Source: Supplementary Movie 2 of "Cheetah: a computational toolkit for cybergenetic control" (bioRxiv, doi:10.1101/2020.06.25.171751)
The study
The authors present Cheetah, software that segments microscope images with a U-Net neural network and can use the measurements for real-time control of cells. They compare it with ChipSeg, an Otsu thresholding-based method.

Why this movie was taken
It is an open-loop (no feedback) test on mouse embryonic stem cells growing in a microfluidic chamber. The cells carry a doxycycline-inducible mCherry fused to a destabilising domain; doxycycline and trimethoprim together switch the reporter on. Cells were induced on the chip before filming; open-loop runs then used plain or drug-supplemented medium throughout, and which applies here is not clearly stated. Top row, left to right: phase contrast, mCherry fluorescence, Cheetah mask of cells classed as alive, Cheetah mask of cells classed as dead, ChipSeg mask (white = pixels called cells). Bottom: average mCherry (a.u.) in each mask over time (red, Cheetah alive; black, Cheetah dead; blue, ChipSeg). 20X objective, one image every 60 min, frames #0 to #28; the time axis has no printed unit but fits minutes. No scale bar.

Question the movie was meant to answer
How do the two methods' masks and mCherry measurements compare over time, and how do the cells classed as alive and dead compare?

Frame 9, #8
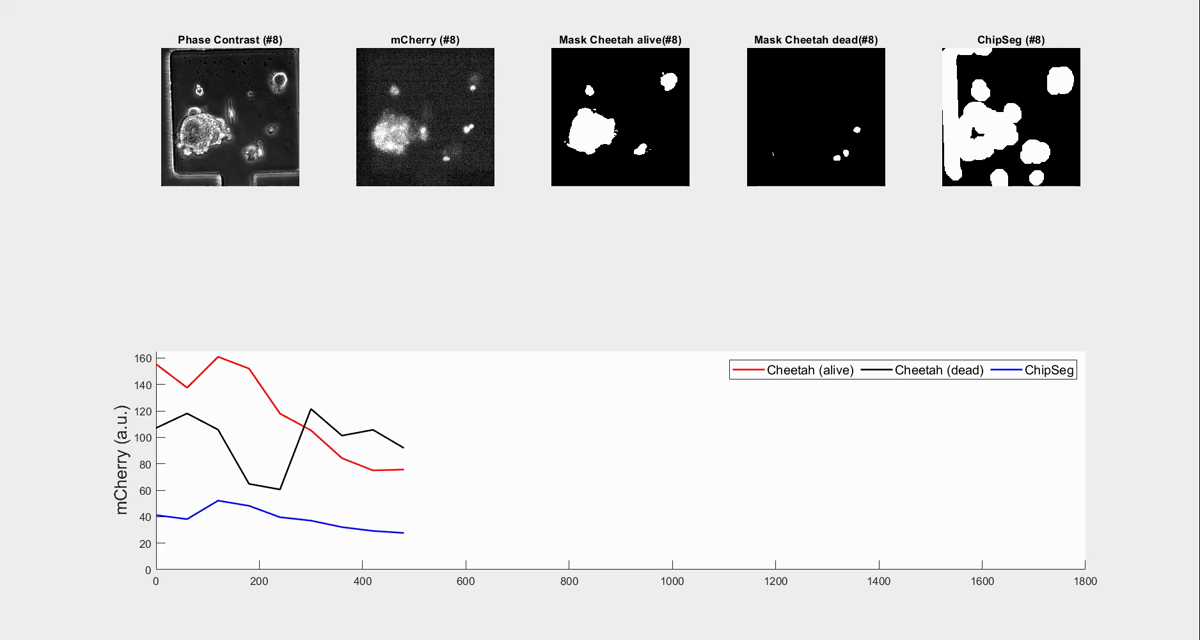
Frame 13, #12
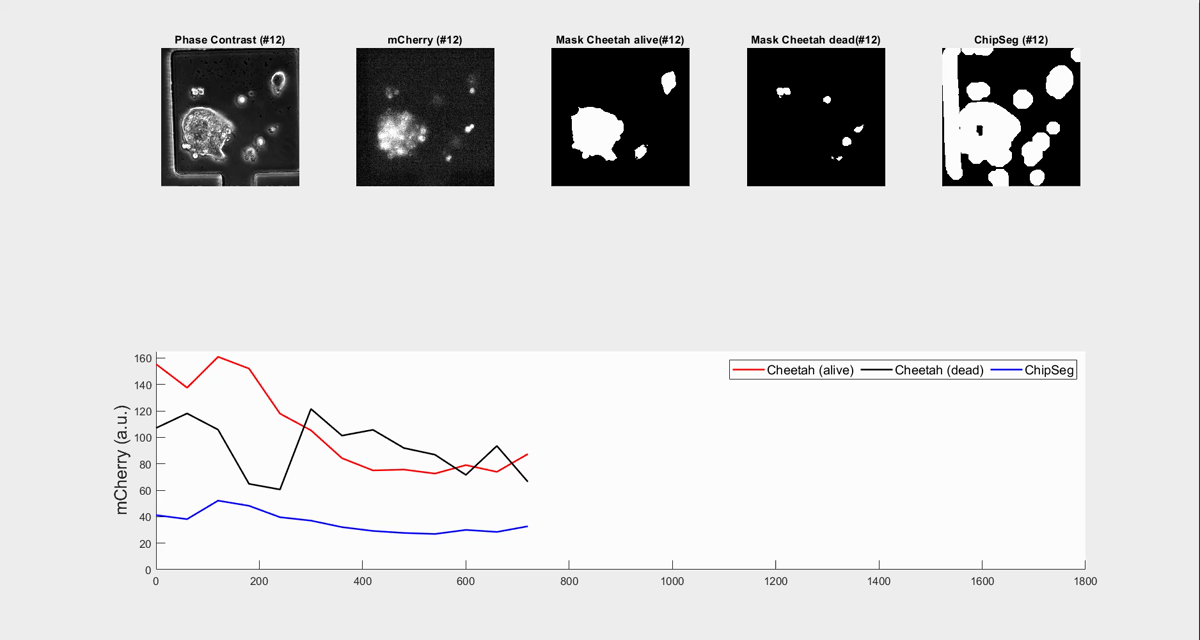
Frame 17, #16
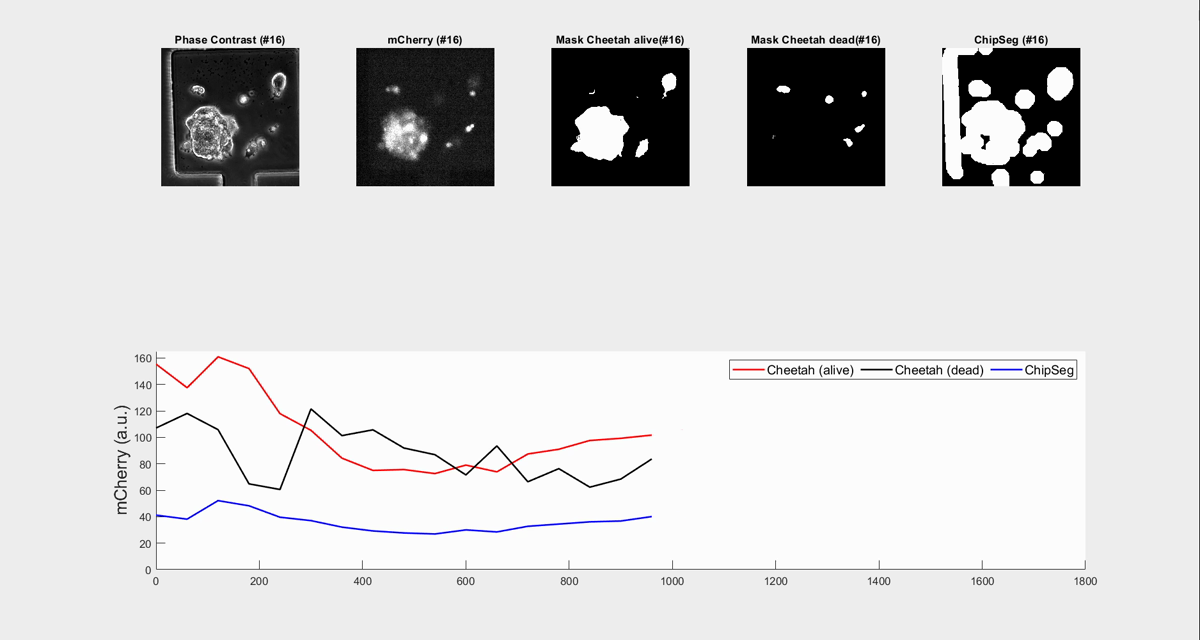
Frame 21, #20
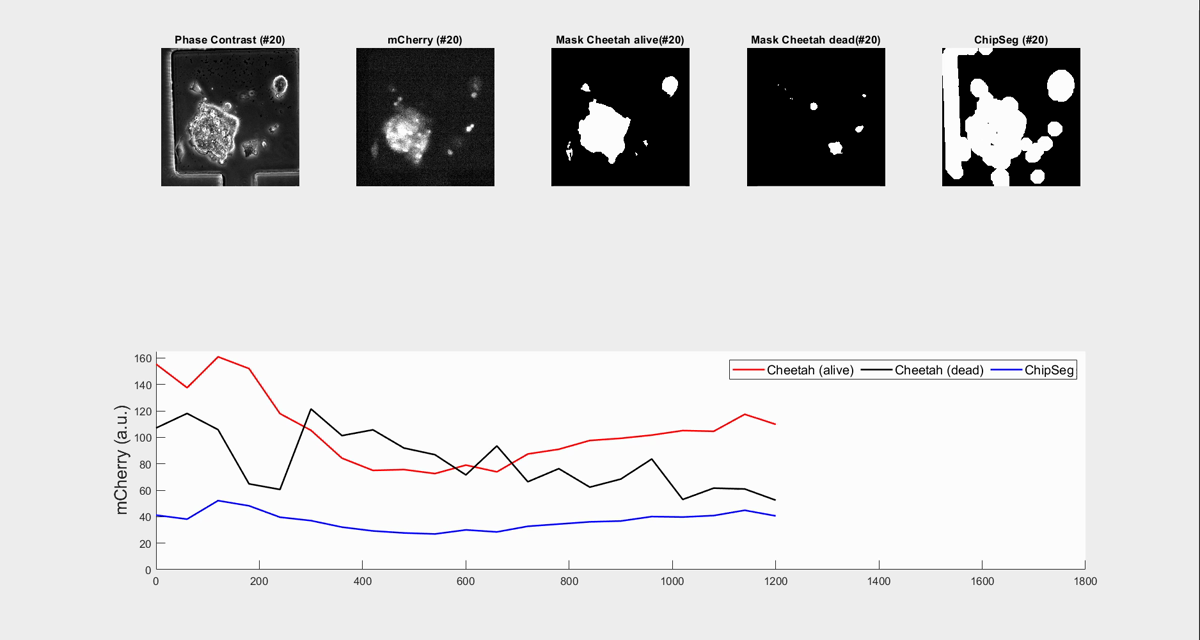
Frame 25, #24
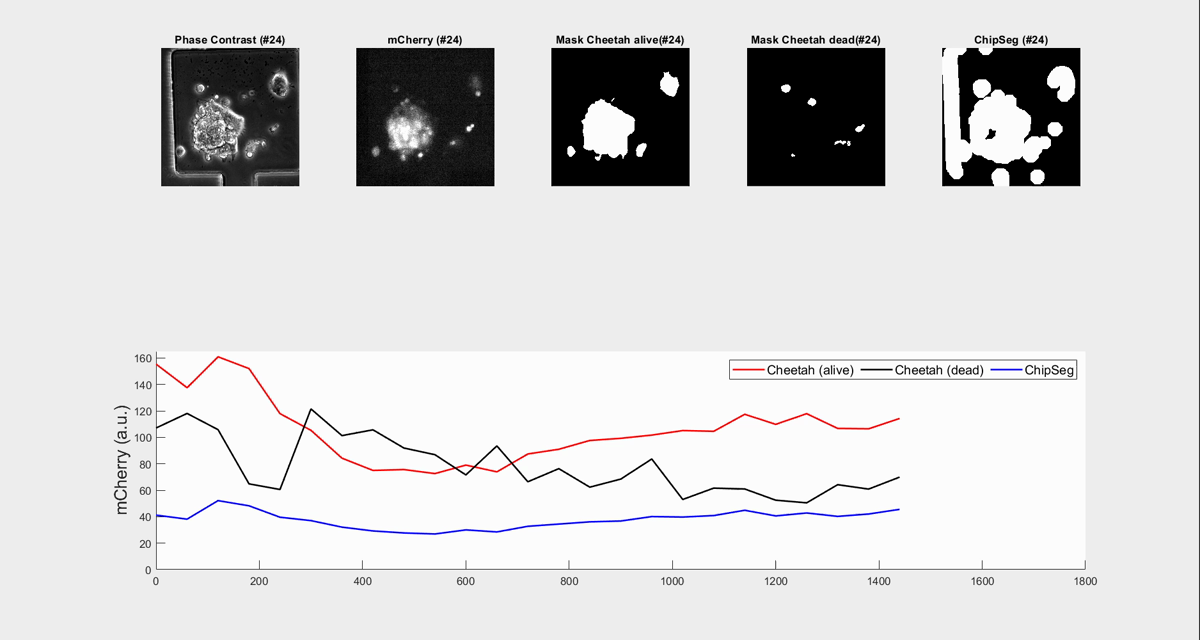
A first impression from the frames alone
A rounded dead-class body stays put for about 7 h, then appears on the colony rim within one frame and later fades from the dead class. Seen: in the dead masks this body keeps nearly the same place from #9 to #16. At #17 that place is empty and a dead-class object lies about a tenth of the panel width closer, against the colony; the ChipSeg blob disappears there too and the colony outline gains a bump. The rim object then stays nearly in place, moves slowly along the rim, and is reduced to small pieces by #25. Notes: the rim object holds almost no mCherry. Inference: the colony may have captured a dying cell and begun to clear it; healthy epithelial and embryonic cells are known to engulf dying neighbours. Hourly imaging cannot prove identity, so wash-away of one body and extrusion of another from the colony is a serious alternative.

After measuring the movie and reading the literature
Dying stem cell probably burst where it lay
In one event, a rounded dying cell near a mouse stem-cell colony seems not to have been pulled whole onto the colony: a faint cell-sized ghost stayed where it had lain for the last eleven hours, while a smaller, dimmer body of unknown origin appeared at the colony edge in the same hourly frame.

What cannot be tested comes first: there is one event, no viability dye and one image per hour, so neither membrane rupture nor the identity of the bodies is proven.

The first reader saw a dead-class body beside the colony for seven hours and then a dead-class object on the rim, and suggested capture and clearance. The mask events are real. The body sits at (80-82,51) from #10 to #16; at #17 an object is at (68,60), about 16 px away. Stage shift at that step is 0.1 px or less, and focus is steady.

The phase image does not fit a whole-body move. With the pre-body image subtracted, a pale, textured, outlined disc remains at the original site at #17-#18 and becomes a compact core with a faint halo by #20-#26. The site was blank at #0-#8. The remnant is there in 12 of 12 later frames, keeps a weak average mCherry signal (single frames can be within noise), and never comes closer than 16 px to the colony.

The body was probably an elongated dim cell that rounded up at #9. Its mCherry fell from 2920 to 1458 over seven hours, then to about 380 at that site in one. Slow loss followed by abrupt loss of refractility and fluorescence, with a ghost, fits lysis of an uncleared dying cell; this is inference.

The rim object is a thin ring with a satellite and, at #17, a faint stalk to a notch in the colony. I favour a bleb or small dying cell from the colony. Several measurements weaken this. Its mCherry is 28-39% of the body's at equal radius and rises by #24; rim and ghost together hold about half of the body's signal, so one body that split and leaked remains a real rival (20%). Both changes share one hour, in which another dead-class body also shrank, so a flow pulse is possible. Controls for a footprint come from shorter stays.

Clearance is not seen: the rim object is outside the alive mask in 8 of 8 frames, and a similar dim disc is still on the rim at #25-#28.

Movie 3's one stable dead body never moves to the colony (23 of 23 frames). The source paper compares masks and follows no single body. Lysis of uncleared apoptotic cells in culture is known; engulfment in mouse blastocysts is known too. The useful point is narrow: in this event a ghost missed by the dead masks (and, at #17, by ChipSeg) made two mask objects look like one moving cell.

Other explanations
1. One body split: it burst and a vesicle or fragment went to the rim (about 20%). For: same hour; rim and ghost together hold about half of the body's mCherry; small particles at #18-#19. Against: no link or track between the sites, while a stalk joins the ring to the colony.
2. The whole body moved to, or was captured by, the colony and left residue (about 8%). For: same hour; a leaking corpse could lose mCherry on the way; the place left by the rim object reads 37-41 at #25-#26 against 26-27 before, so slight residue or colony glow is possible there. Against: the remnant is cell-sized, textured and condenses to a core; no mark at places the cell left earlier (#9 site 24-26 at #17-#20; elongated-cell site 29-38 at #9-#14). Those stays were short, so this is a weak control for a seven-hour stay.
3. The body moved out of focus (about 5%). For: pale disc with faint rings. Against: mCherry lost, a core later at the same place, field focus unchanged.
4. Wash-away plus new debris at the same place (about 2%).
A pulse of flow is not excluded and could underlie any of these: near (101,94) another dead-class body shrank to a small bright spot at #17, and the upper-left cluster spread. Engulfment of the rim object: 0 of 8 dead-mask frames (#17-#24) lie inside the alive mask.

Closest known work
Nearest, PMC5216131 (opened, targeted passages): uncleared apoptotic cells in culture go on to swelling and membrane damage (secondary necrosis), with time-lapse of macrophages. Same: rounded dying cell, then loss of contents. Differs: other cells, induced death, LDH assay. Left as new: only one unlabelled example beside a mouse ES colony. PMC8720079 (opened, targeted passages): gradual pore formation in apoptosis-driven secondary necrosis, L929 cells with dextrans. PMC8085119 (opened, targeted passages): 20-26% of TUNEL+ nuclei in mouse blastocysts were inside neighbours and about 9.5% extruded, so capture and extrusion are both plausible; fixed embryos, and no internalisation seen here. PMC4110749 (opened, targeted passages): 10-min time-lapse of human ES cells with frequent death after plating and division; the passages read do not follow corpses. My searches found no closer case.

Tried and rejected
Stage drift and focus change as causes of the step. Bleaching: total mCherry did not fall from #16 to #17 (345276 to 346257). My earlier comparison of rim and body mCherry used unequal radii; redone at equal radius it gave 28-39%, so I withdrew 'a quarter or less'. Region sizes from the thresholded difference image merged with neighbours and were not used. A census of dead-class tracks gave no second clean test of a ghost. Panels are display-scaled and compressed and the body's phase is saturated, so intensities are relative.

